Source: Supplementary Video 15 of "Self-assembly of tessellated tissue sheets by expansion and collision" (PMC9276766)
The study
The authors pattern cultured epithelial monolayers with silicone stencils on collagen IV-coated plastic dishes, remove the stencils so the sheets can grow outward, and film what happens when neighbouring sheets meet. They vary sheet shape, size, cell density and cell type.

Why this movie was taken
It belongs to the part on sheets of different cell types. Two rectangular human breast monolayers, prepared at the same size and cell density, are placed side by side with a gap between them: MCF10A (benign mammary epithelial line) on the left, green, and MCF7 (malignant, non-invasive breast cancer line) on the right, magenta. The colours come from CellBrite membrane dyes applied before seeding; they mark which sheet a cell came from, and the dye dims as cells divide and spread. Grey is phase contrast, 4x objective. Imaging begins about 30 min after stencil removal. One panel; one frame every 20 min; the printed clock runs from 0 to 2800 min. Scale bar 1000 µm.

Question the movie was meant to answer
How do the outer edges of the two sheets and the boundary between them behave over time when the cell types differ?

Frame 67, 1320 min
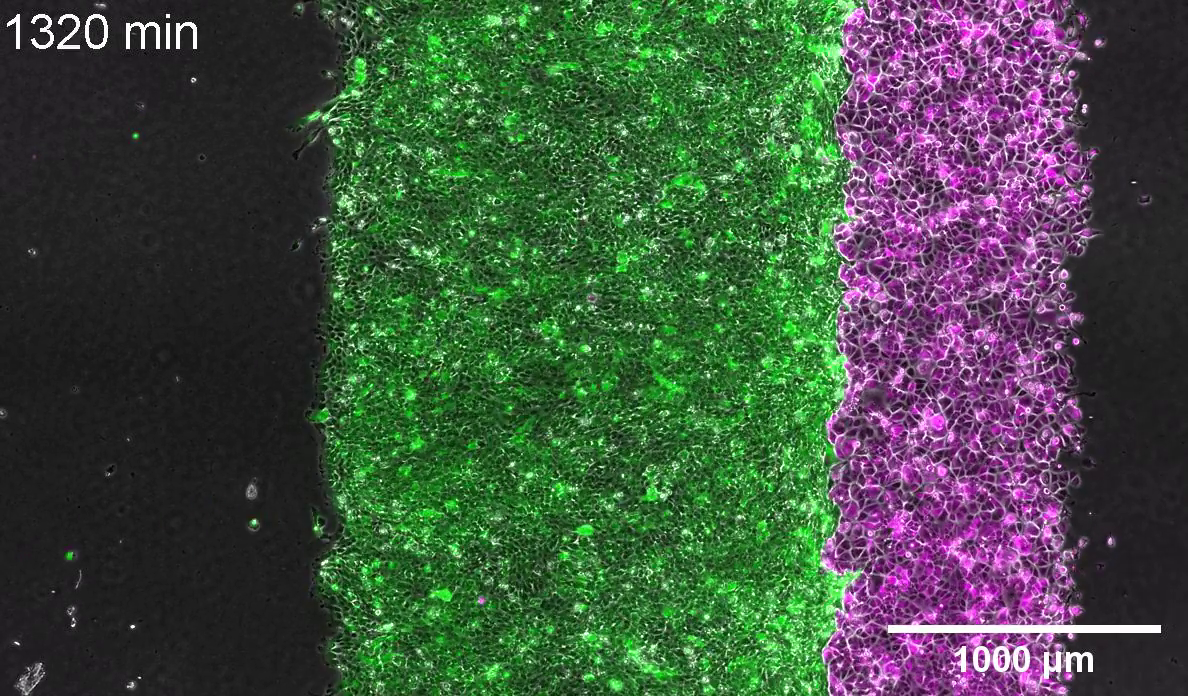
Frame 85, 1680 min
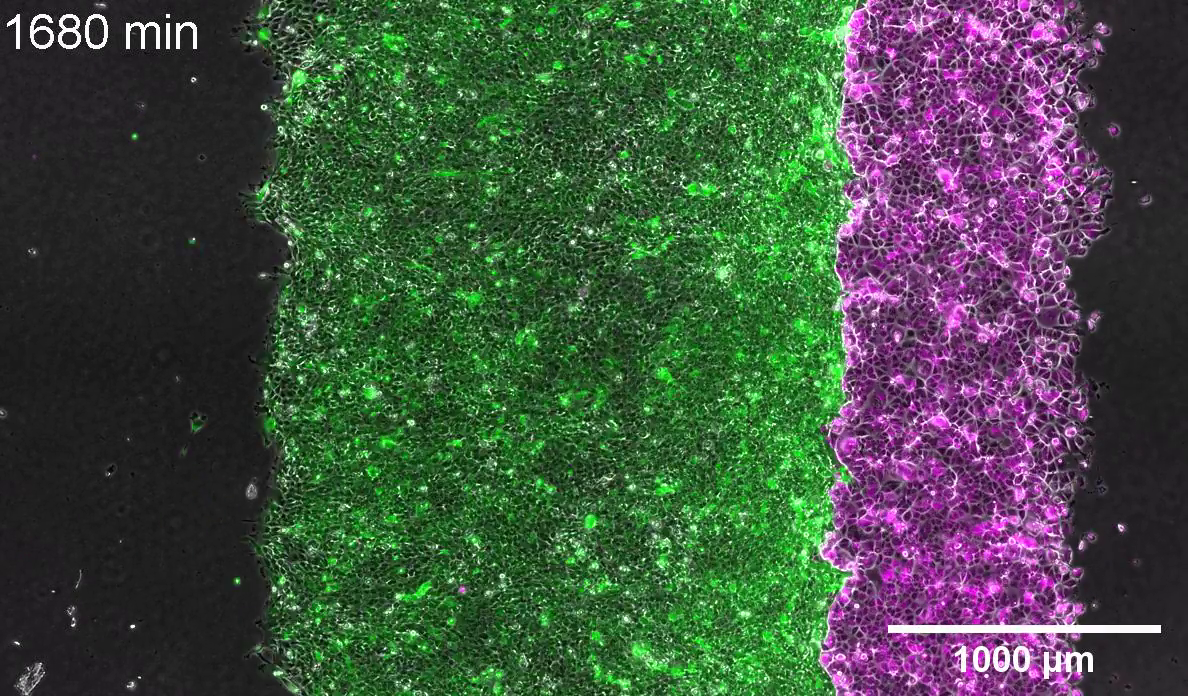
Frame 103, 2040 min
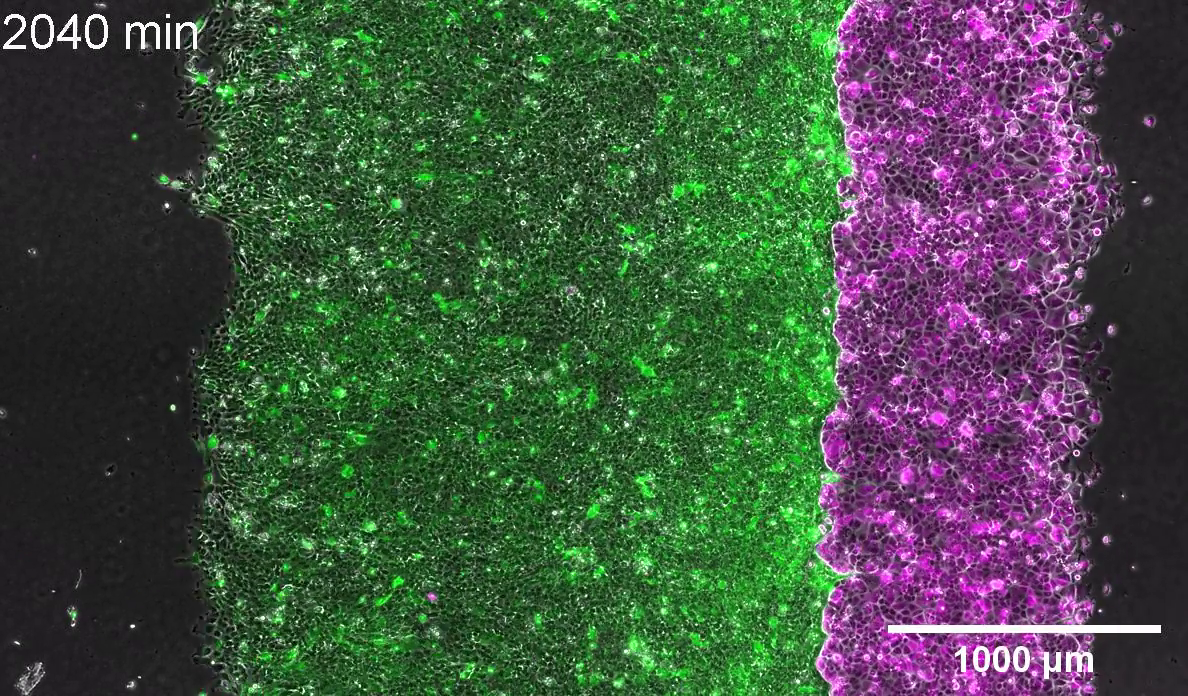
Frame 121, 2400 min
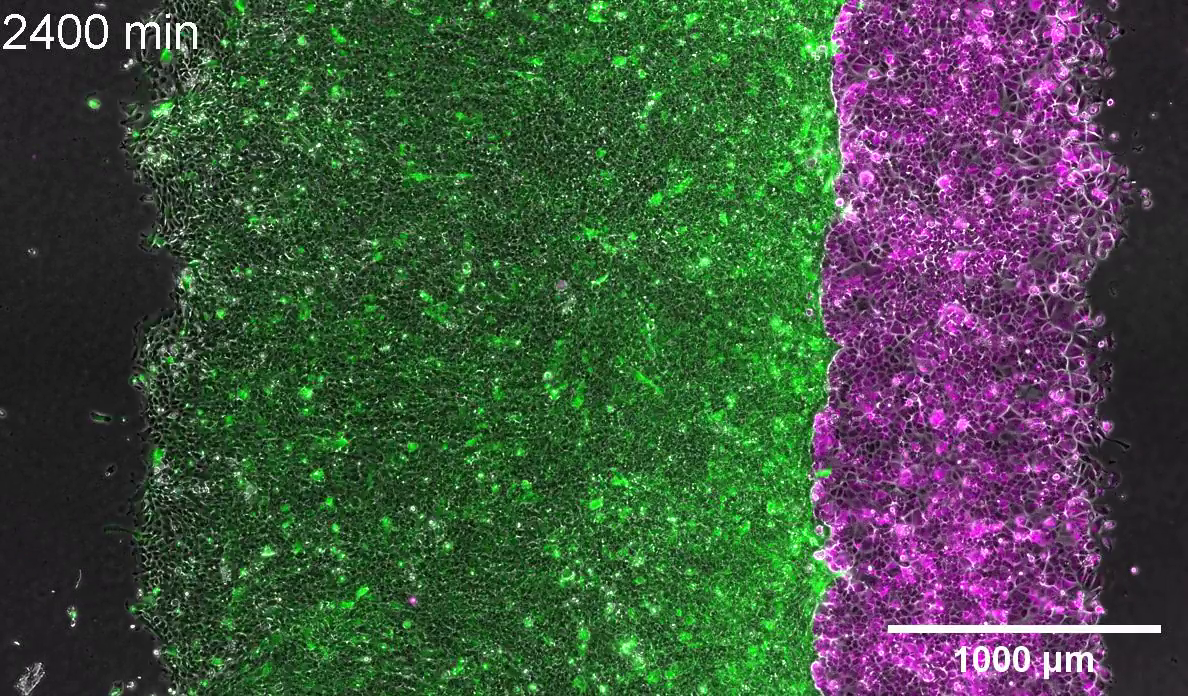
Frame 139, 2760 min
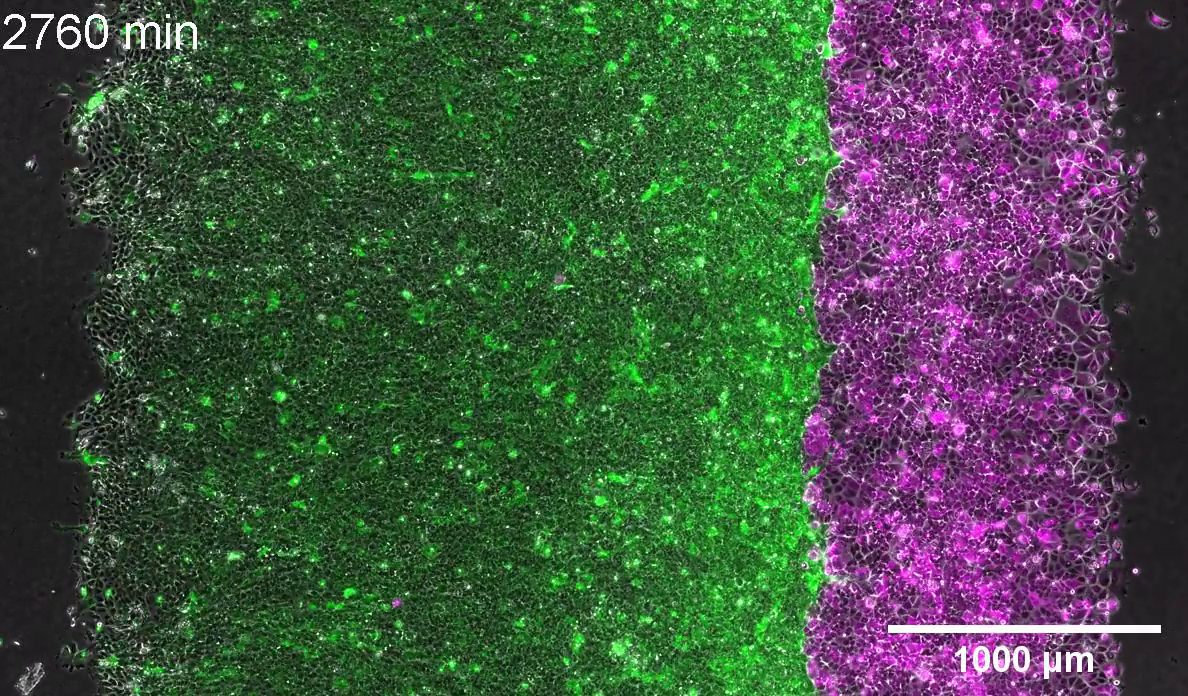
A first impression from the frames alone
The boundary reverses: the faster, wider MCF10A sheet first gains slightly, then yields ground to nearly immobile MCF7. Frames: the interface moves slightly into MCF7 by 1320 min, stalls by about 1680 min, then slips back mostly 50-100 µm toward MCF10A by 2760 min, while MCF7 also creeps outward on its open side. MCF10A cells beside the contact turn toward their own open edge as this starts. Knowledge: collisions of one cell type tend to shift toward the narrower or sparser sheet, the opposite of this. Inference: two processes on different clocks may act, a brief push by arriving MCF10A cells, then slow growth pressure from MCF7 while the MCF10A free front draws its sheet away. MCF10A cells also drift away from contact in the study's matched pair, so withdrawal alone could explain much of it.

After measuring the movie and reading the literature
Slow cancer sheet gains ground after collision
After a fast sheet of benign breast cells hits a slow sheet of breast cancer cells, the border moves a little into the cancer sheet, stalls, then drifts back about 70 micrometres toward the benign sheet; the paper's text states the backward displacement and its averaged plots show the whole sequence.

When the fast benign MCF10A sheet meets the slow MCF7 sheet, their border does what the first reader described, in the one movie of this kind and in 4 of 4 quarters of its contact line. Sampled debris stays within about a micrometre after the first frames. The border moves about 30 µm further into MCF7 between 1080 and 1320 min, some of it the last gaps closing, peaks near 1560 min, then goes back at about 4 µm/h to lie 67 µm behind its 1320 min position by 2760 min.

The cause is not settled. Force measurement, blocked division and a barrier were not available, and the timing test did not decide: leftward flow starts first in MCF7 in 2 of 4 quarters and first in MCF10A in the other 2. What is seen is that MCF10A near contact slows from about 26 µm/h to near zero and then flows back toward its own open edge as the border turns. MCF7 beside the border moves back at about 2 µm/h and, farther in, hardly at all, although the sheet widens from 931 to 1143 µm.

Other movies help a little. In the MCF10A pair, cells also turn away after contact, so backflow does not need MCF7, though one side reverses more weakly. Around an MCF7 circle, MCF10A near the contact stops and never turns, and the border does not return. Border return and MCF10A backflow thus go together in 2 of 2 MCF10A-MCF7 movies. I favour withdrawal with MCF7 spreading into the ground left, but shape differs between those movies, the match with MCF7's earlier edge speed is loose (7 or 4.5 µm/h, depending on the window), and growth pressure remains possible. The reader's two-clock account is partly supported: the push and the withdrawal are visible, growth pressure is untested.

One pair alone is weak evidence, since MDCK control borders wander up to about 75 µm and the MCF10A pair drifted 35 µm. The replication comes from the paper: the mean of 11 collisions in Fig. 6e-f shows the border bending slightly into MCF7 and then returning.

The paper's text also reports that MCF7 displaced MCF10A and that MCF10A reversed velocity from the boundary inward, suggesting adhesion differences and a tissue-scale contact inhibition. Comparable displacement is known for normal and Ras sheets. The finding is real, but it is this movie's published result; what remains is a tentative reading of push against withdrawal.

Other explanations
1) MCF7 growth pressure pushes the border: for, MCF7 widens 23%, a dark-spot count near the border rises 571 to 653 per mm2 (weak proxy), and MCF7 turns first in 2 of 4 quarters; against, leftward MCF7 flow fades within 200 µm of the border, and farther-in flow does not rise as the retreat begins. About 0.25; a mix with withdrawal is quite possible. 2) MCF7-specific repulsion or adhesion difference (authors' suggestion): untested. The MCF10A pair reverses without MCF7, but only one side matches: -7.0 on the left and +2.6 µm/h on the right, against -4.7 to -6.3 with MCF7; absence of reversal in Video 16 also speaks against it. About 0.12. 3) Density gradient: MCF10A looks the more closely packed, the wrong sign, but counts are unreliable and the authors did not measure it. About 0.03. 4) Stage drift: excluded in Video 15. 5) Chance drift of one pair: MDCK controls wander up to about 75 µm and the MCF10A pair 35 µm, so this movie alone is weak; the n = 11 mean has the same sign.

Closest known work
Nearest: PMC9276766 (opened), the same experiment, reporting the displacement and the velocity reversal and plotting the full sequence. Left as new: only the comparison with Videos 13 and 16, suggesting that border return goes with MCF10A backflow. PMC7757824 (opened, passages): model of published normal/Ras sheet collisions in which one sheet is pushed backward, with opposite winners in HEK and MDCK; other cell types, and no advance-then-return in the passages read. PMC6589087 (abstract only): heterotypic contact inhibition between epithelial and fibrosarcoma cells. PMC6548300 (abstract only): normal cells trigger EphA2-dependent repulsion of Ras cells.

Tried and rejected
Stage drift rejected. Timing of reversal across the border: no consistent leader; windows next to the border may mix the two sheets, and the 1 px control reads 5-11% low. Edge-speed match for passive filling: loose, and depends on the window chosen, so no longer claimed. My earlier statement that the MCF10A pair reverses at least as strongly held for its left side only and is withdrawn. The inner MCF7 edge at 880 min failed and is unused. Dark-spot counts not relied on. Video 16 has no debris for registration. Supplement page 10 could not be shown. Nine literature searches found no other MCF10A-MCF7 sheet collision, within open titles and abstracts.

